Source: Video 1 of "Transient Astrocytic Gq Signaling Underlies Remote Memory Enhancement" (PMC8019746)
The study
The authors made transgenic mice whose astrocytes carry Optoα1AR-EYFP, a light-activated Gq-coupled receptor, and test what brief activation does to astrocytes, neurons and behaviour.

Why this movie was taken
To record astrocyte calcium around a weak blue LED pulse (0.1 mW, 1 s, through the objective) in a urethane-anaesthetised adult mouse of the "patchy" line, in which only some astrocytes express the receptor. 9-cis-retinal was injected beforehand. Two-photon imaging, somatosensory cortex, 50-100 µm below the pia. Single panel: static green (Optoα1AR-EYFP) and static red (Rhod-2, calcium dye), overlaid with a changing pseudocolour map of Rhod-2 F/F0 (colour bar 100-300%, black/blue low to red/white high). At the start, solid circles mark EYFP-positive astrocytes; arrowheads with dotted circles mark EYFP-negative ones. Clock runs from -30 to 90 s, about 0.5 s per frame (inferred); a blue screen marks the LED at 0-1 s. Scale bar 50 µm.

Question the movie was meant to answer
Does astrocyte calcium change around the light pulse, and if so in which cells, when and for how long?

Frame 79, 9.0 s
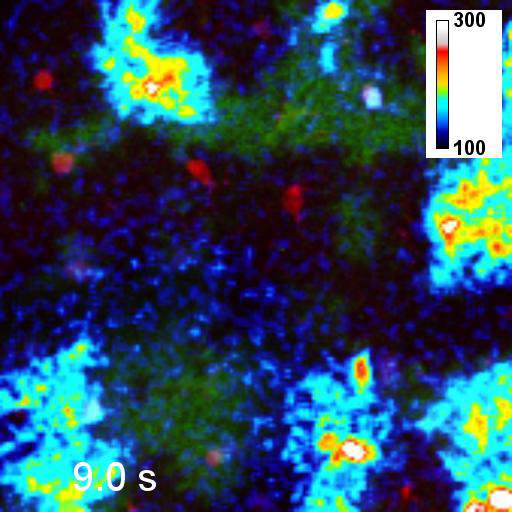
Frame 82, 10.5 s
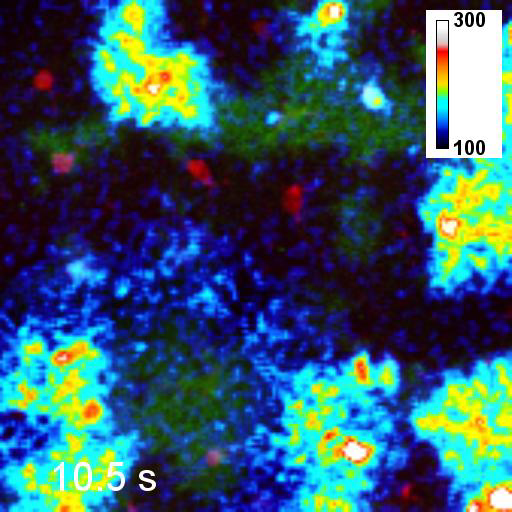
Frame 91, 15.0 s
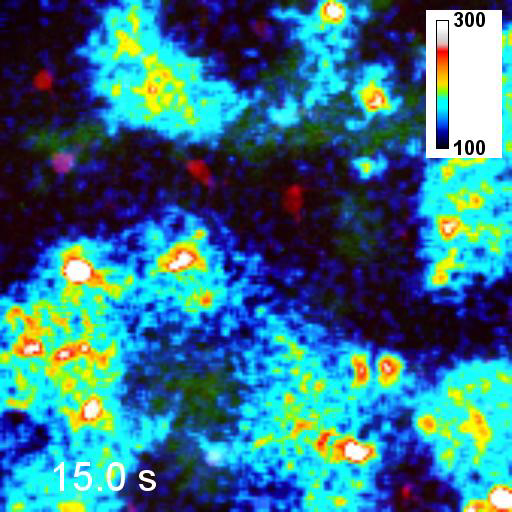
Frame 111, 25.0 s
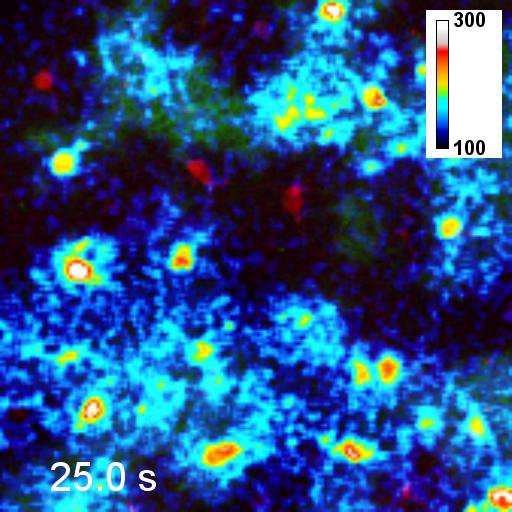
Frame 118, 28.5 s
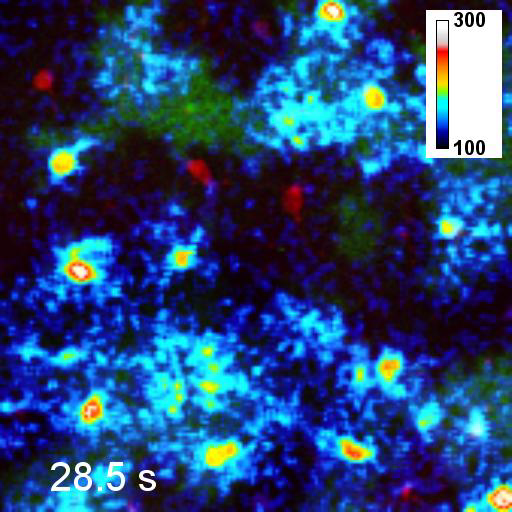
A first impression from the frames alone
A receptor-rich core responds last, from the outside inward, and flickers while its neighbours clear. Seen: the core stays low while active tissue surrounds it, then fills inward by about 25 s. Mid-scale hotspots run from about 23 s to 33.5 s and shift position, and the last patch breaks up near 39 s. Visible receptor therefore fails to predict timing here by about 20 s compared with the upper-left territory. Inference: retinal may be scarce there, receptor may be in internal membrane or weakly coupled, buffering or extrusion may be strong, or the core may need input from its neighbours.

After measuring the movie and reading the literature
A receptor-bright patch lights up late, from outside
In one movie, after a weak light pulse, a patch of mouse cortex with plenty of visible light-sensitive receptor stayed quiet for about 20 seconds while calcium closed in from its edges at roughly 2 micrometres per second; why it was late was not tested.

What was not tested comes first. This is one late core in one weak-light movie, nothing was blocked, and only one plane was imaged, so the cause is open.

What is seen is solid. I recovered F/F0 by inverting the overlay. The EYFP-bright core at lower left is flat until about 10 s, creeps no more than quiet tissue until 18 s, and surges to 160% at 29 s. It starts at 19.5-24 s depending on threshold, against 6.5-8 s at upper left. It fills from outside: onset rises towards the centre from all four sides, a 38 µm silent island is gone by 23.5 s, and ring timing gives 1.7-2.6 µm/s. Random smooth fields do not mimic its link with distance to early tissue (0 of 300).

Several parts of the first reading fail. Fluctuations are ordinary, hotspots stay at fixed sites, the response is not prolonged, and the core is not alone: an upper-right EYFP-bright band is also late.

Counting tiles separates two questions. Receptor goes with whether tissue responds: 45 of 46 EYFP-bright tiles did, against 1 of 36 EYFP-dark tiles in the upper field. It does not fix when, since 11 of those bright tiles started at or after 15 s. In the lower field 40 of 60 EYFP-dark tiles responded, but a shade-like zone there makes that label unsafe.

Under strong light, in another field, EYFP-positive tissue fires at 3-5 s, and an EYFP-dark gap fills inward at about 2.5 µm/s, a spread that PPADS reduces in the authors' hands. This suggests that the core was primed by its own receptor but tipped by its surroundings. I give that 40%.

Evidence against it is real. Active tissue at upper field failed to recruit dark neighbours even a few micrometres away, and the second late band does not fill cleanly inward. A sharp 9 s step at the lower soma suggests a border rather than a smooth wave. An intrinsically slow core (30%) therefore stays close, and a depth mismatch between EYFP and Rhod-2 (15%) cannot be excluded.

The paper measures somata only and does not report this core. Delayed, centripetal and uneven astrocyte activation are known. It is a new case of a known kind; a depth stack, PPADS and graded light on one field would decide.

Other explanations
(1) Intrinsically slow core, independent of neighbours (scarce retinal, poorly coupled or internal receptor), about 30%. For: upper-right late band without clean inward fill, silent dark neighbours, step at the lower soma. Against: it needs a delay gradient pointing inward from every side. Strong buffering or extrusion is not supported: peak about 160% and duration 13.5 s are near those elsewhere.
(2) Depth or channel mismatch, about 15%: EYFP lies in another plane than the Rhod-2 signal. For: EYFP (940 nm) and Rhod-2 (820 nm) imaged separately, soft edges, no clear central soma. Against: fine EYFP texture (0.047) equals that of lower-right (0.049), which fired early. Not testable in one plane.
(3) Vessel-like shade lowering blue dose or distorting EYFP, about 10%. For: a large low-Rhod-2 zone. Against as cause of delay: its darkest flanks (13-14) fire first and the core (25) is as bright as upper-left (26). It makes the 'EYFP-negative' label of the lower flanks unsafe; 40 of 60 EYFP-dark lower tiles responded, against 1 of 36 in the upper field.
(4) Threshold, noise or display artefact, under 3%.

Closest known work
NEAREST: PMC8019746 (source, opened): delayed, apparently propagating, PPADS-sensitive activation of EYFP-negative cells under strong light. Left as new: a receptor-bright region doing this late, inward fill under weak light, and its speed, in one event.
PMC11089000 (opened, passages): conditional, thresholded centripetal spread from processes to soma over seconds in hippocampus; same outside-in form, natural drive, no receptor map, ends on a soma.
PMC11062919 (opened, passages): local input spreads through Cx43 to neighbours with heterogeneous timing; some astrocytes do not respond. Different stimulus.
PMC5640625 (opened, passages): cultured waves at 22.6 and 9.3 µm/s, faster than here.
PMC7875401 (opened, passages): ChR2 model, spread to unstimulated cells limited by buffering.
PMC10487464 (opened, passages): same mouse line, vessels; no late receptor-bright region in the passages read.
PMC10278990 (abstract only): process-to-soma spread during locomotion.

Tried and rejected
Dropped on checking: the statement that the core behaves like a receptor-negative domain, because receptor-dark upper tissue in the same movie stayed silent (35 of 36 tiles). Also rejected: special flicker and moving hotspots; prolonged response; hidden early release; strong buffering; shade as cause; uniqueness; a simple rule that brighter EYFP means later (-0.04 among bright later pixels). Some ROI baselines in a check were spoiled by circles or the blue screen; conclusions on timing rest on checks. Bootstrap ranges in a check resample pixels of one event and are not biological replicates.

